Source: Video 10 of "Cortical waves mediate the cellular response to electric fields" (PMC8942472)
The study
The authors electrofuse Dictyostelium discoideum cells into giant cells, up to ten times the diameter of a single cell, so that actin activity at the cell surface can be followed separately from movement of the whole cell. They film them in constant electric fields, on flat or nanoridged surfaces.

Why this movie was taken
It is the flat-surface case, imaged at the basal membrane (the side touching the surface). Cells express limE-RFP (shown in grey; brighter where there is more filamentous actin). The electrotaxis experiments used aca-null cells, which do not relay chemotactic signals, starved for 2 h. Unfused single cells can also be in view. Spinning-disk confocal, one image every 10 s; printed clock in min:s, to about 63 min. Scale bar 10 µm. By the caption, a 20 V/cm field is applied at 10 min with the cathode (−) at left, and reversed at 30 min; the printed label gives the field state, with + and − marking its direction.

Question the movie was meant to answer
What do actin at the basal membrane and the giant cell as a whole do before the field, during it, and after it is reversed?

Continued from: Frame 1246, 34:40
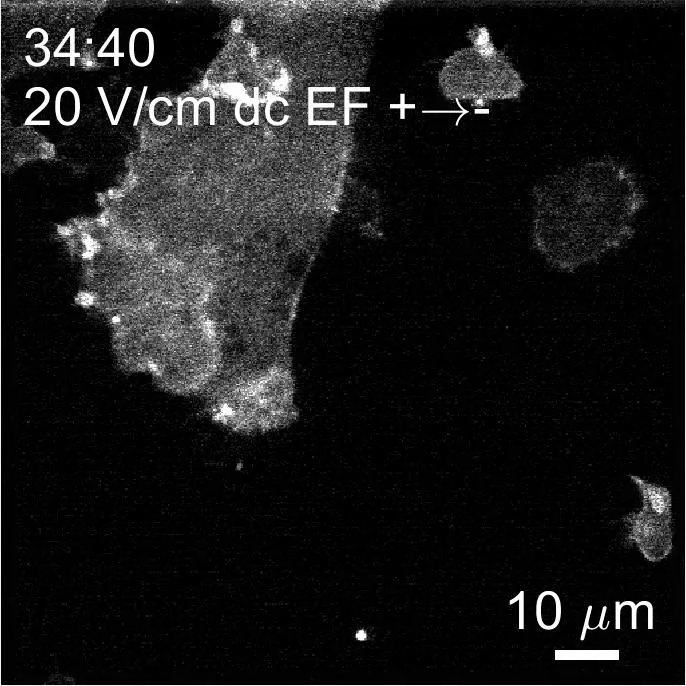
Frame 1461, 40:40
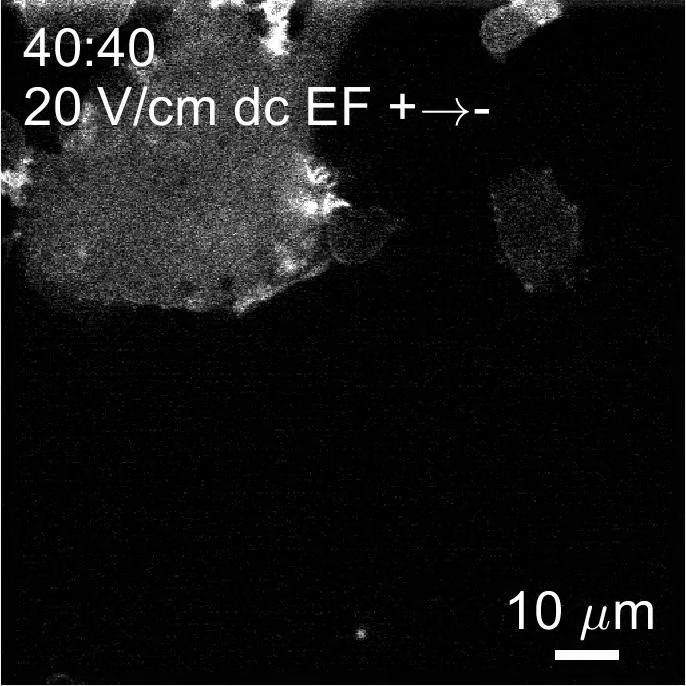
The giant cell keeps migrating toward the old cathode until about 38:40, roughly 8.5 min after reversal, and only then turns. Its middle moves another 6 µm that way as the old front spreads and the opposite flank withdraws a similar distance. The flank facing the new cathode then re-extends about 7 µm by 40:40. A delay of this length matches the 8-10 min that single Dictyostelium cells need to reverse fully [PMC6679393], so the giant cell's size need not explain it.

LimE-RFP patches appear on the formerly smooth, new cathode-facing flank from 35:40, though neighbours touching this margin could contribute. By 39:40 they have become convoluted, ruffle-like actin, which strengthens to 40:40, when a dorsal section of the cell also carries its densest tufts there. This fits the field slowly shifting where the cortex is most excitable. The old front keeps spiky tufts until about 36:40-37:40, then its lower part becomes smooth and dim, while some actin persists higher up, so old and new fronts coexist. Interior rings and puncta are brief, but this section lies above the contact, so basal waves and their timing are hidden.

The lower end withdraws about 20 µm in two steps, probably by myosin II-driven contraction. Unfused neighbours are mixed: two move cathodeward, one about 8 µm anodeward.

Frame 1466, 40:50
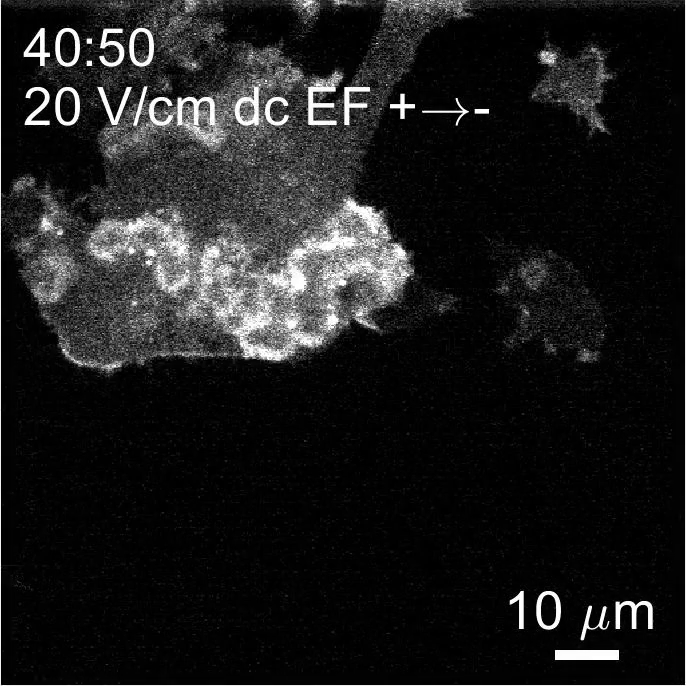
The giant cell's basal cortex carries broad actin waves, with the most extensive and brightest on the side facing the new cathode. There, a convoluted limE-RFP network about 30 µm across reaches the cathode-facing and lower margins, its nested bands surrounding dim pockets dotted with actin puncta. This strengthens the case for repolarisation: wave activity, as well as marginal ruffles, is now biased toward the new cathode. The field may be making that cortex easier to excite.

The bias is incomplete. A horseshoe-shaped front occupies the anode half, while the lower anode corner keeps only a thin actin edge. A ring-like patch on the old front's flank may belong to the giant cell or to a touching neighbour.

These waves did not arise in 10 s: the neighbours turn flat and spiky as focus returns to the basal membrane, and all cells shift roughly 9 µm together through repositioning. When this basal bias began is therefore unknown. After allowing for the shift, the cathode-facing margin has barely moved. From its upper end a dim arm about 8 µm wide runs off the top of the view, probably what remains of the cell's elongated upper body.

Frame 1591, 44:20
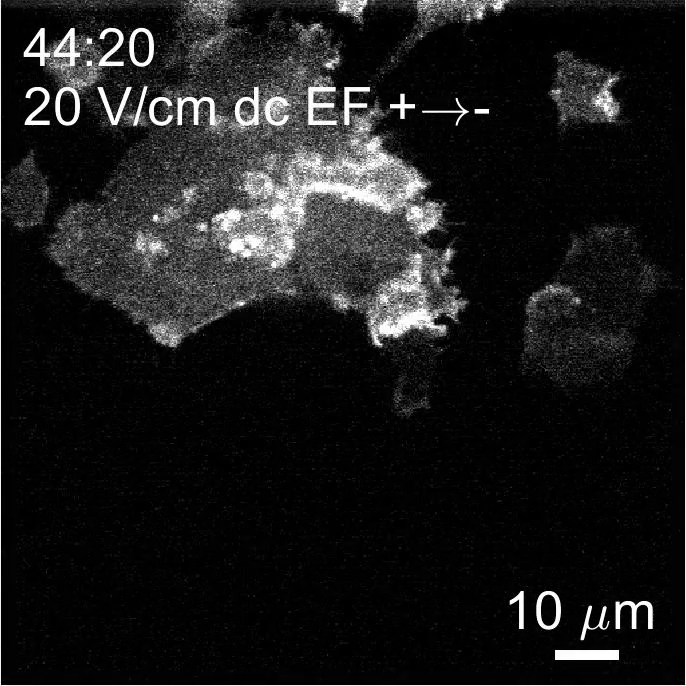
The giant cell now moves as a whole toward the new cathode: its cathode-facing margin gains about 6 µm, mostly after 42:30, while the lower anode corner withdraws over 10 µm. The unfused neighbours do not share this shift, so it is not repositioning. The dim arm running off the top of the view thins from about 8 µm to a thread under 2 µm by 44:10, as a poorly protruding, trailing part of the cell would when its contents drain or contract into the body.

The convoluted actin network first resolves into closed limE-RFP rings by 42:00. Those in the anode half break into patches, and mid-cell rings end as clustered puncta. On the cathode side, rings join into a band that arches and widens by 44:20 toward the upper cathode margin, leaving probably refractory dim cortex behind. A second assembly brightens in the lower cathode corner and pushes out a spiky lobe. The field may thus favour wave survival on this side, with contraction drawing in actin-poor margins: the lower edge becomes concave, and a lower lobe lasts only until about 43:10. The ring-like patch on the old front's flank probably belonged to a neighbour, since a separate cell now lies there.

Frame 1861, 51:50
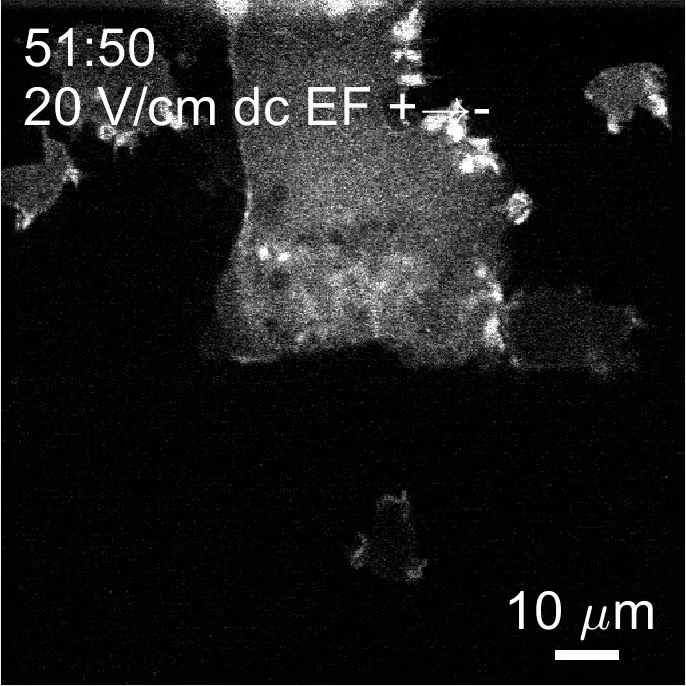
The giant cell keeps migrating toward the new cathode, now mainly by pulling in its rear. The anode margin withdraws about 28 µm, most of it by 49:10, leaving a smooth flank with only a thin limE-RFP edge. The cathode side gains roughly 12 µm by 50:30, then gives back several micrometres at its lower part, where an unfused cell comes into contact. Neighbours share no common shift, so this is real movement, and the cell ends narrowed along the field axis. Contractility, probably myosin II-based, may dominate at the actin-poor rear.

The arched wave reaches the upper cathode margin by 45:30 and is spent by 46:50. A rounded lobe about 14 µm wide, rimmed with actin, then bulges from the lower cathode corner and is absorbed into a broader front by 48:00. Scattered puncta and faint bands follow, while compact tufts line the cathode margin by 51:50. Polarity thus outlasts individual broad waves, though focus may hide weak ones. The lower tip's extension is temporary.

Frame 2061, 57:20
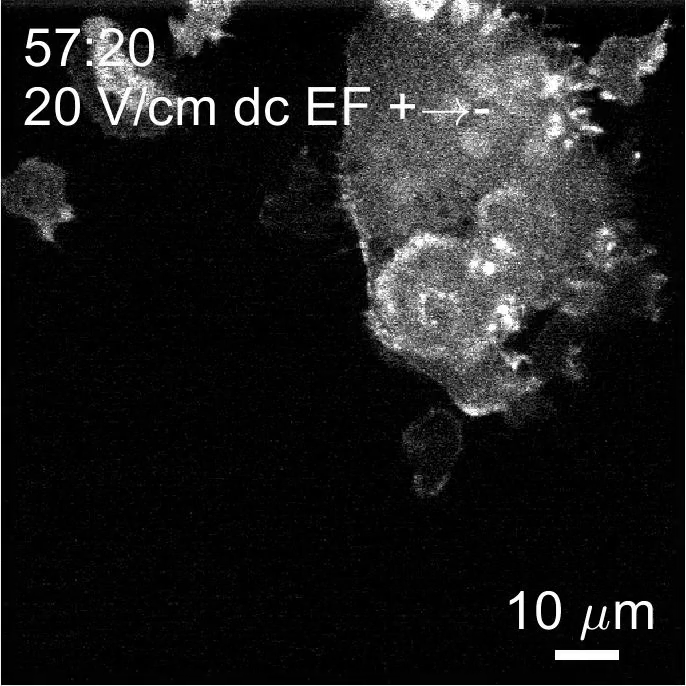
The giant cell now migrates toward the cathode with both ends moving: its anode flank advances about 18 µm at a fairly steady pace, near 3 µm/min, and the cathode margin gains a similar distance, filling in its upper concave part. Neighbours share no common shift, so this is translocation. The steady rear withdrawal, with thin probable retraction fibres on the flank, suggests sustained contraction coupled to the front.

LimE-RFP tufts line the cathode margin throughout, becoming more spiky by 57:20, while an unfused cell overlaps the lower cathode edge and blurs the true boundary there. Inside, puncta form rows by 55:30 and thin out by 56:30.

At 57:20 a ring about 18 µm wide occupies the lower anode-side corner, around a smaller inner ring. The outer ring is already visible, fainter, at 57:00-57:10, and a patch there at 56:30 may be its origin; growth at about 0.2 µm/s would fit a wave, and the inner ring may be re-ignition. Its sudden brightening at 57:20 is probably the section returning to the basal membrane. The rear can thus still be excited, yet the margin beside this ring has drawn in: a wave there has not reversed the cell's polarity.

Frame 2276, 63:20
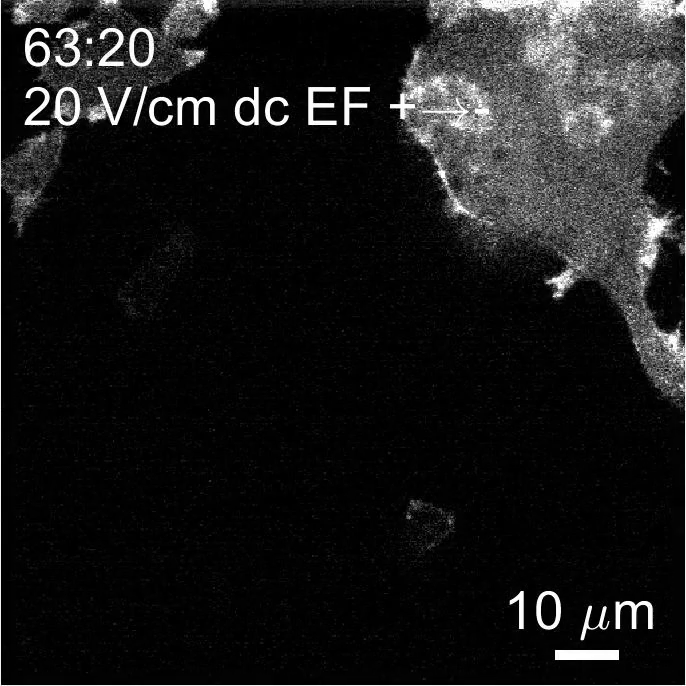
The giant cell keeps migrating toward the cathode even as a large actin wave ignites at its rear. By 58:20 the rear limE-RFP ring has opened and joined the neighbouring arc, leaving dim, probably refractory cortex bordered by puncta. This supports a true wave rather than refocusing alone. Its upper front travels away from the lower anode corner and is an oblique mid-cell band by 59:20, when that corner collapses by about 11 µm into a straight, actin-edged flank. Contractility probably takes over once the wave leaves.

New, fainter rings rise in the dim area by 60:20 and break up by 62:20, consistent with recovered excitability. At 63:20 a ring-like patch holds the upper anode margin, which retreats less than the actin-poor flank below.

The leading edge leaves the field, so its advance cannot be measured. The lower cathode corner is drawn into a narrow arm, with strong actin along its cathode-facing edge. One dim single cell moves about 20 µm anodeward, so neighbours still vary.

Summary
The giant cell's basal cortex behaves as an excitable medium: F-actin, reported by limE-RFP, ignites locally, spreads as rings and bands, and leaves dim, probably refractory membrane that can fire again. The section repeatedly climbs above the contact and returns in single steps (05:20, 12:50, 20:30, 31:00, 40:50, probably 57:20), so quiet interiors with marginal tufts show the flanks, not a resting basal cortex. Without a field, fronts arise on several margins, with a late bias toward the future anode. In the first field, waves occupy both halves (12:50-21:30), then fragment (22:30). The anode end withdraws about 20 µm by 23:30; a smooth rear and cathode-facing tufts are clear by 29:30, and from about 29:00 the whole cell migrates toward the cathode. After reversal at 30 min it keeps moving toward the old cathode, at roughly 1.6 µm/min, until about 38:40. Actin builds on the new cathode side from 35:40, broad waves are strongest there at 40:50, and from about 42:30 the cell moves toward the new cathode at roughly 2 µm/min. Margins generally advance where waves arrive and retract where actin fades, consistent with wave-driven protrusion and probably myosin II-based contraction.

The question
The movie answers partly. Before the field, basal actin is multifocal, without cathodal bias (00:10-09:10). During the first field, both halves keep waves for over ten minutes (12:50, 20:30, 21:30); the cell first contracts at its anode end, then polarises and migrates cathodeward only near 29 min. Reversal is answered best: front and rear continue together toward the old cathode for about 8.5 min, then turn; basal waves favour the new cathode side by 40:50, and the cell migrates that way to 63:20. Debris fixed on the glass rules out stage drift between 22 and 40:40. That delay resembles the 8-10 min single Dictyostelium cells need to reverse [PMC6679393]. The onset of basal wave bias remains unknown, because both switches were followed by out-of-focus periods. This is one cell, partly out of view, without a field-free control of equal length, and the unfused cells respond inconsistently.

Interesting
1. Polarity outlasts both the cue and individual waves. The cell migrates toward the old cathode for about 8.5 min after reversal, tufts persist at 51:50 after the arched wave is spent, and a rear wave at 57:20-59:20 does not reverse migration. A slower polarity state may bias protrusion and contraction. Good confidence in the persistence, low in its cause. Test by imaging PIP3, Ras activity and myosin II together, and by triggering rear waves optogenetically.

2. The rear often leads. Large anode-side withdrawals (22:20-23:30, 44:20-49:10) follow local actin loss and can exceed the gain in front. Rear contractility may limit how fast so large a cell turns. Moderate confidence in the withdrawal, low in its cause. Test with myosin II-null giant cells or blebbistatin, plus traction-force imaging.

3. Bright puncta line the trailing borders of waves (14:40, 20:30, 42:00, 58:20). In other giant cells limE forms two peaks flanking the PIP3 band [PMC6413885], so the puncta may mark the trailing peak; disassembly remnants, endocytic sites or adhesion foci are also possible. Confident that they recur, unsure what they are. Test with fast TIRF of Arp2/3, clathrin and paxillin markers alongside PIP3.

